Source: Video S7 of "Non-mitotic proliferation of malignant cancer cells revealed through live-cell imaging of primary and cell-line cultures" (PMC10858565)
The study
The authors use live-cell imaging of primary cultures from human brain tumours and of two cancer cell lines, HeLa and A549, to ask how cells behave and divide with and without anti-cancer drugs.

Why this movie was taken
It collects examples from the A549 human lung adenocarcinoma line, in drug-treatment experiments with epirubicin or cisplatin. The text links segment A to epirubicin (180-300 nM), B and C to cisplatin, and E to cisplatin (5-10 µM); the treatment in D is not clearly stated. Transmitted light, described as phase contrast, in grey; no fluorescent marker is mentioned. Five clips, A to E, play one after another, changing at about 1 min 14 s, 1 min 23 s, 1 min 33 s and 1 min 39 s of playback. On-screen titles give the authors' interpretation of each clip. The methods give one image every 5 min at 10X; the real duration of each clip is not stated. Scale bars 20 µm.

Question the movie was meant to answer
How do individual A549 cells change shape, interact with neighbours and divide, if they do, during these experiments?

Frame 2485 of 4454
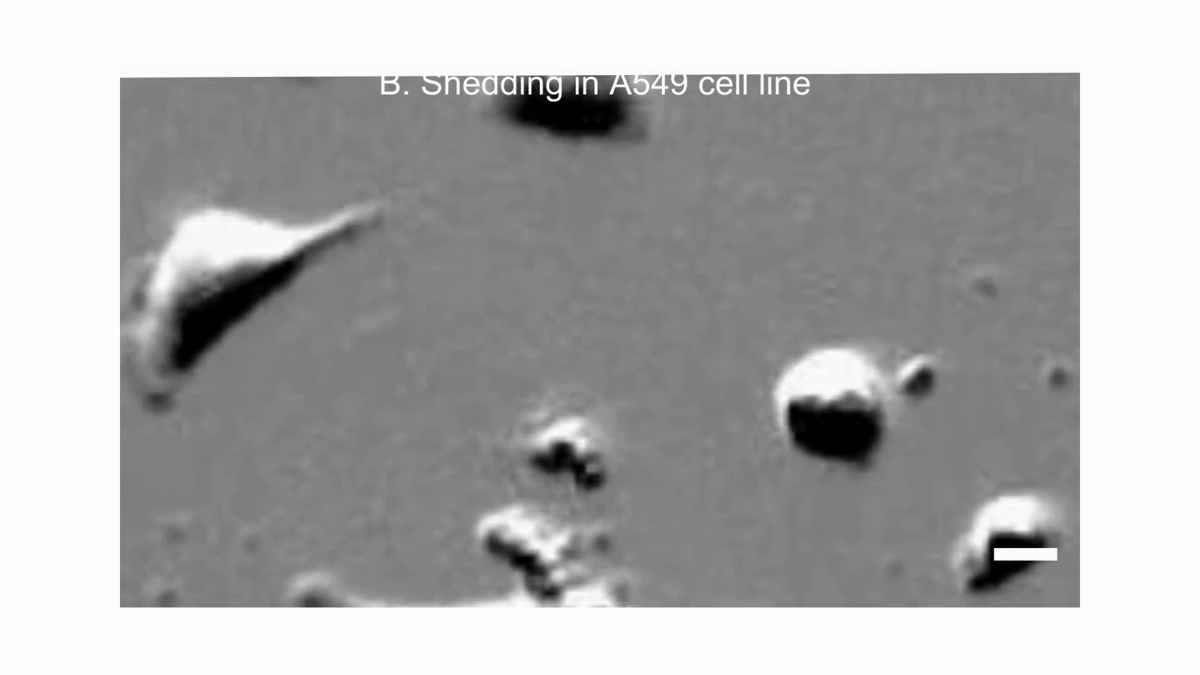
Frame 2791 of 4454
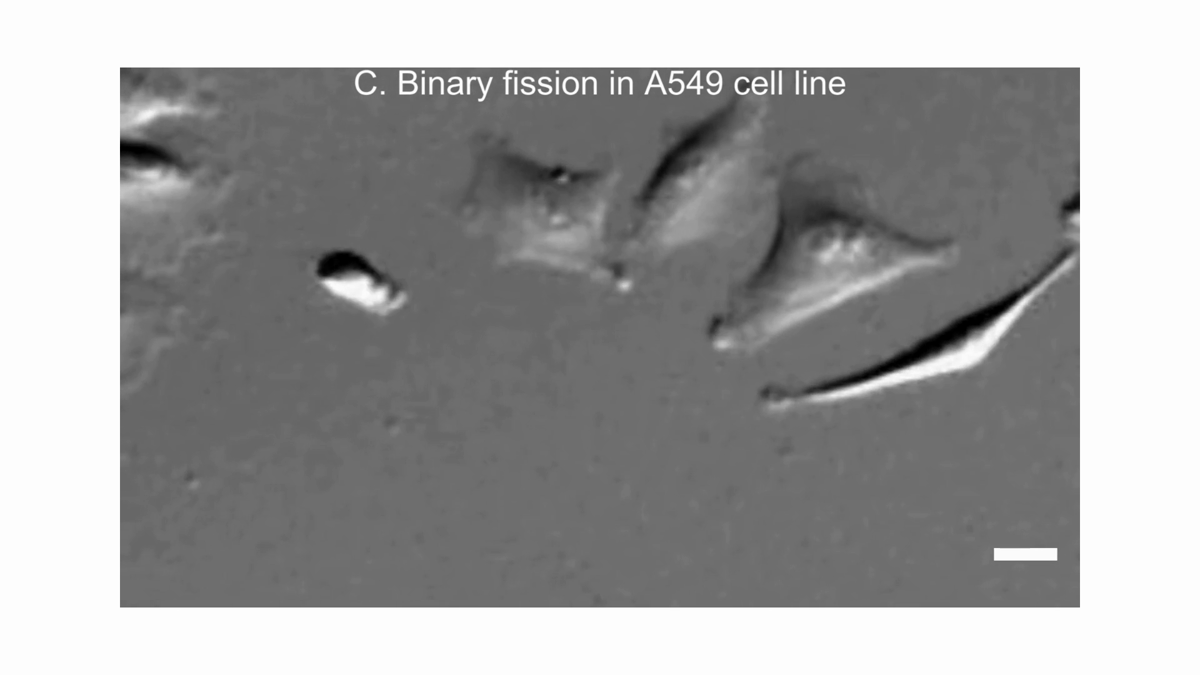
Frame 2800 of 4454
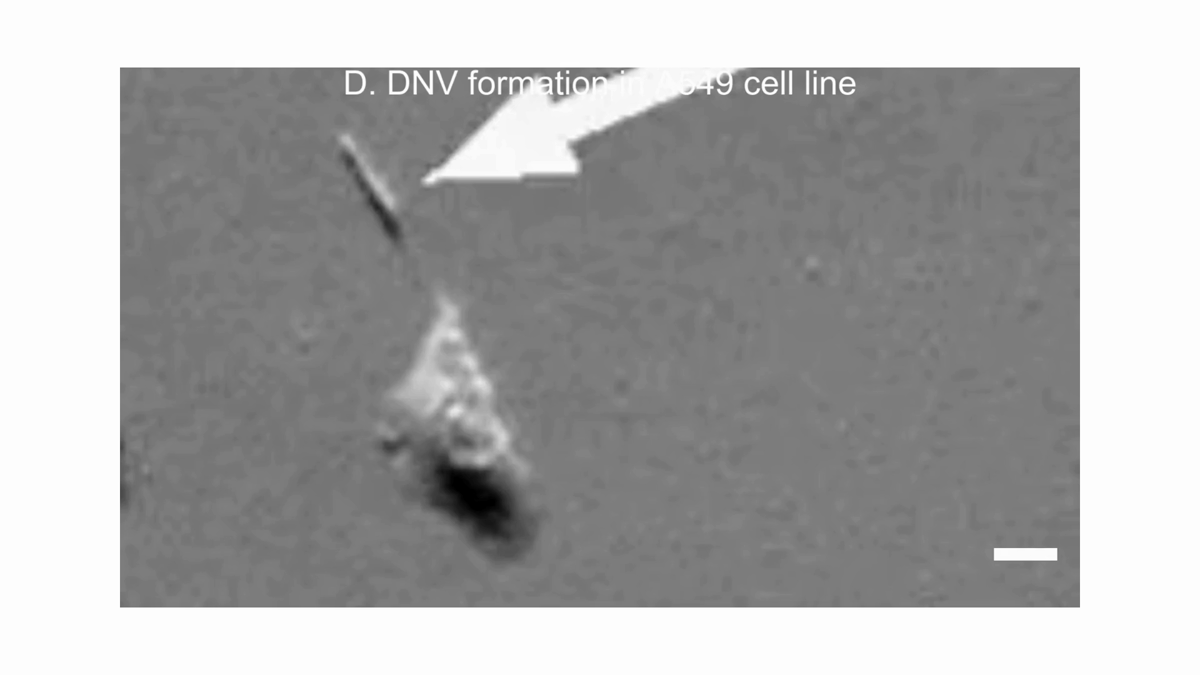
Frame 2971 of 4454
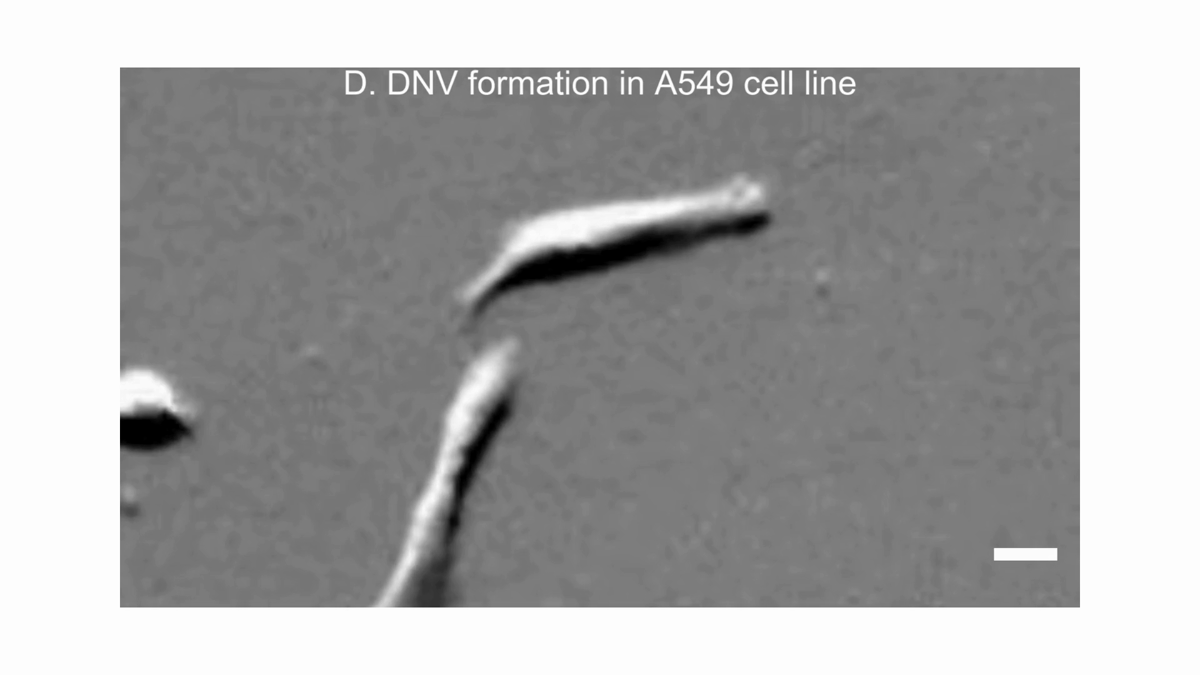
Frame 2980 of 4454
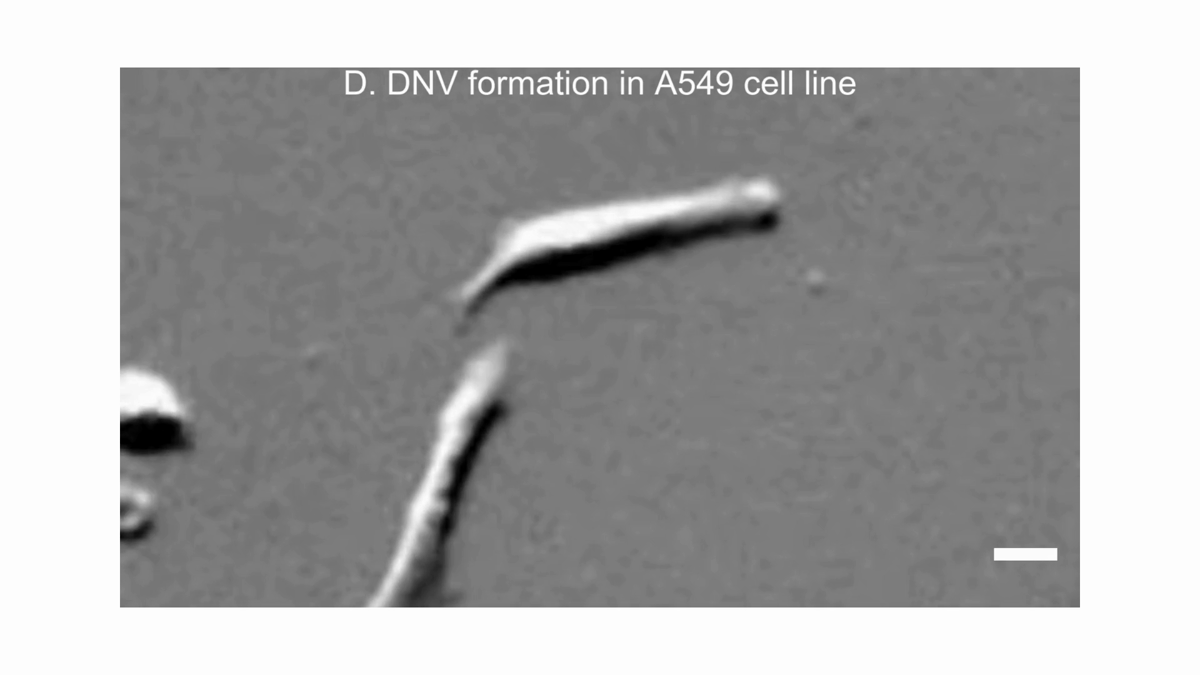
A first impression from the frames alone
A rod-like extension may survive mitotic rounding and be reabsorbed by only one daughter. Seen: a rod nearly 40 µm long lies in line with the cell tip. It shortens and thickens as the cell rounds, then vanishes as a round body about 12 µm wide appears on the facing daughter, whose outline later becomes smooth. Inference: a distal cytoplasmic compartment tied by an unresolved strand returns to one daughter, so cytoplasm is divided unequally. This contrasts with the title, which implies formation of a vesicle. Cells normally keep retraction fibres in mitosis, but a compartment this thick is less usual. A separate fragment or coincident polar bleb remains possible.

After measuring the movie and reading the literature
Cell remnant left out of division may rejoin
In one lung cancer cell from a drug experiment, a thin rod about 40 µm long stays outside while the cell rounds up to divide, then is gone when a knob appears on the nearer daughter; the authors already report this as a cell part that skipped mitosis and joined one daughter.

Three things come first. Whether the rod is continuous with the cell cannot be tested in unlabelled images; the moment of supposed retrieval falls between available frames; and the test of unequal division came out against the claim. All that follows concerns one cell.

A cell entering mitosis normally rounds up, leaving thin retraction fibres along which daughters respread. Clip D shows something bulkier. A rod about 40 µm long lies in line with the narrow tip of an A549 cell in five of five kept frames. As the cell rounds, the gap between them grows from about 15 to 30 µm, then falls to 20 µm; the rod shortens from 44 to 37 µm and gains a dark knob at its near end. Rod and cell shift left while a background speck stays still. Eight file frames later the cell is dividing, the rod is gone, and a knob about 14 µm across, halo included, caps the facing daughter; one kept frame later the knob is gone. The observation is real, though thickening is weak.

Is the knob the rod? Probably, at about 60%. Alignment and coincident timing favour it, and one Case 70 cell reels in a plainly attached tail during mitosis. A linking strand is not established: three tests of the gap disagree on which frames show it. The strictest, against the cell's own edges, finds structure only after rounding, and an annotation and the rod's halo may contribute. Against the reading, one HeLa division among three examined forms a brief polar knob with no rod beforehand, and the knob is probably larger than the rod's volume.

Unequal sharing of cytoplasm is not supported. After the knob has gone, the supposed recipient is slightly the smaller daughter, 758 against 814 µm². It later covers more area, but by spreading, and the other daughter is cut at the field edge. Selective inheritance of contents is untested.

The supposed conflict with the title is a misreading: DNV means daughter number variation. The authors mark rod, round cell and knob with arrows and write that 'part of the cell did not participate in mitosis but joined one of the daughter cells afterwards'. The finding is already in print. Figures 4 to 8 do not show this cell; supplement images could not be displayed. Their category is doubtful, since the furrow splits the cell in two and no nucleus is visible in the knob, but without DNA labelling that is inference.

The nearest independent work, isomorphic endothelial division, concerns cells that evade rounding and divide unequally; this one rounds and divides about equally. What remains new, a tether and selective contents, is untested, so I score it low.

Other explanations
(1) Rod and knob separate (about 30%): rod severed or lost, knob an anaphase polar bleb. For: one HeLa division in S6C forms a polar knob at 3043-3049, gone by 3055, with no rod; knob here is equally brief; knob volume exceeds assumed rod volume. Against: loss, birth and alignment must coincide within 8 frames, and I saw no free rod afterwards by eye. (2) Debris or another cell's fragment pulled in or engulfed (about 7%): continuity unproven; alignment and shortening speak against. (3) A true third daughter that fuses, as the DNV title suggests (about 3%): the two main bodies follow an ordinary two-way furrow and no nucleus is visible in the knob, but there is no DNA label. (4) Drift, splice or overlay artefact: unlikely; speck fixed. White arrows are the authors' annotations.

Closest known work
Nearest: PMC10858565 (source, opened): same cell, same claim in words and arrows; gives no test of continuity, so only tethering and selective contents remain as new, both untested. PMC7619237 (passages read): elongated endothelial cells keep processes through mitosis ('isomorphic' division) and give unequal daughters; same - process kept in mitosis, asymmetric inheritance; differs - those cells evade rounding, ours rounds fully and the daughters are near equal in area. PMC7614879 (passages read): MCF10A daughters respread along retraction fibres, Ras-V12 severs them; differs - thin fibres, no thick compartment rejoining one daughter. PMC3382600 (passages read): multi-daughter division of confined HeLa, some daughters re-fuse; differs - true extra daughters. PMC8490981 (abstract opening only, not opened): actomyosin lost at anaphase poles, relevant to the bleb rival.

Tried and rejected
Drift: fixed speck moved 1 px; phase correlation failed at 2833 because of the arrow. Gap strand: three tests with different frames significant; my first version's statement that the strand is seen before rounding and lost after is withdrawn, since the halo-corrected tests say the reverse. Unequal division: no excess in recipient; an earlier split at 2857, 6968 vs 7223 px, agrees; a mask merged with the frame was discarded. Rod free in the field after 2833: not seen by eye, no automated search. Rod-free knobs: 1 clear case; none like it in S6B. Literature search for fragment re-incorporation returned micronuclei papers and the source paper.

